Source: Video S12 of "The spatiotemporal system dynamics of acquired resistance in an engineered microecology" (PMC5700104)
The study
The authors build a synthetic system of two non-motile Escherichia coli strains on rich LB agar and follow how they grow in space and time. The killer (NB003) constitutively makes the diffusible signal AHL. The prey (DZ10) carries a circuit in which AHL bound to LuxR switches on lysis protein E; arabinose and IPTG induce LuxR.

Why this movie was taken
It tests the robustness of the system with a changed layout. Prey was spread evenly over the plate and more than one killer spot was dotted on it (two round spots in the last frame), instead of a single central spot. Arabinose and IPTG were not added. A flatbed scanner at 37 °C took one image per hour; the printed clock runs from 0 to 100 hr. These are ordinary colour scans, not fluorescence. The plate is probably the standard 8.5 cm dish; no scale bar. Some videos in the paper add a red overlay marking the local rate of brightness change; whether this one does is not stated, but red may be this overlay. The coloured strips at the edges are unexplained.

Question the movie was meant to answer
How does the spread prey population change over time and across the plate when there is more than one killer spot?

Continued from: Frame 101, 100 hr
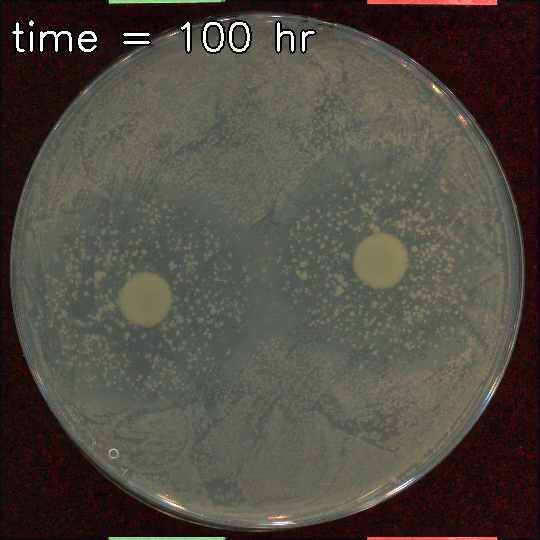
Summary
Killer cells make AHL, which diffuses through the agar. In prey it should bind LuxR and switch on lysis protein E, while both strains compete for the same food. Neither strain can swim, so the pattern comes from local growth and death. The overlay marks brightness change in either direction over roughly the preceding four hours: growth early on, but also later losses.

The killers became visible at 6-7 hr, and prey growth spread over most of the plate by 11-14 hr. From 14 to 23 hr, prey growth slowed sharply around each killer, leaving two nearly round zones reaching about 16 mm from each killer's centre (assuming a standard dish). The distant lawn slowed from about 20 hr, probably as nutrients ran down, while prey between the killers and along the zone borders grew until about 34-37 hr; the midline prey ended as the densest background prey. Colonies appeared inside the zones from about 19-23 hr and grew in an outward wave between 40 and 62 hr. They are probably lysis-resistant prey, though untested. From about 28 to 46 hr a wave of dimming crossed much of the arrested lawn. The lawn later regrew as tiny colonies, and by 92-100 hr nearly all net growth had ended.

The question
The movie answers partly. The pattern is clear: prey first grow widely (14 hr), then each killer suppresses those around it (23 hr), and a prey strip keeps the two zones distinct (53 and 100 hr). The zones are later dotted with colonies, so suppression is incomplete. The two-zone layout supports robustness to multiple killers and to omitting inducers.

The mechanism is less certain. Border prey outlasting the distant lawn, and colonies growing inside the zones, favour AHL-triggered lysis through leaky LuxR over nutrient drawdown. In the study's other plates, prey alone form no round zones (Video S5), and AHL dotted without killers, though with inducers, stops prey around it (Video S2). In a related lysis circuit, added AHL also suppressed LuxR-carrying cells (PMC2912849). However, AHL and lysis are not visible here, prey near the killers stopped sparse rather than being cleared, and there is no matched non-killing spot.

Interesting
1. Hundreds of colonies arise inside the zones, and growth peaks near the killers before moving outward (40-62 hr). Similar colonies arise on inducer plates without killers (Videos S2 and S3), so they need not be stray killers, nor need AHL. The pattern is clear; resistance is only likely. Pick colonies, confirm the strain, sequence the lysis circuit and re-challenge them with AHL.

2. The arrested lawn loses about a tenth of its brightness in a wave starting above and below the midline near 28-31 hr, then regrows as grains from about 49 hr, beginning where it first dimmed. Survivors may be recycling dead neighbours. The pattern is clear, the cause uncertain: prey alone also dim, but only after about 60 hr. Sample ahead of and behind the front for viable counts, lysis and AHL resistance.

3. Both killers brighten slightly near 70-76 hr, most visibly the right-hand one, without widening, then partly fade. It could be recycling of waste or dead cells, but colour shifts too, so drying or changed colony texture is possible. Confidence is low. Repeat with replicate spots, counting viable cells and imaging a growth reporter.

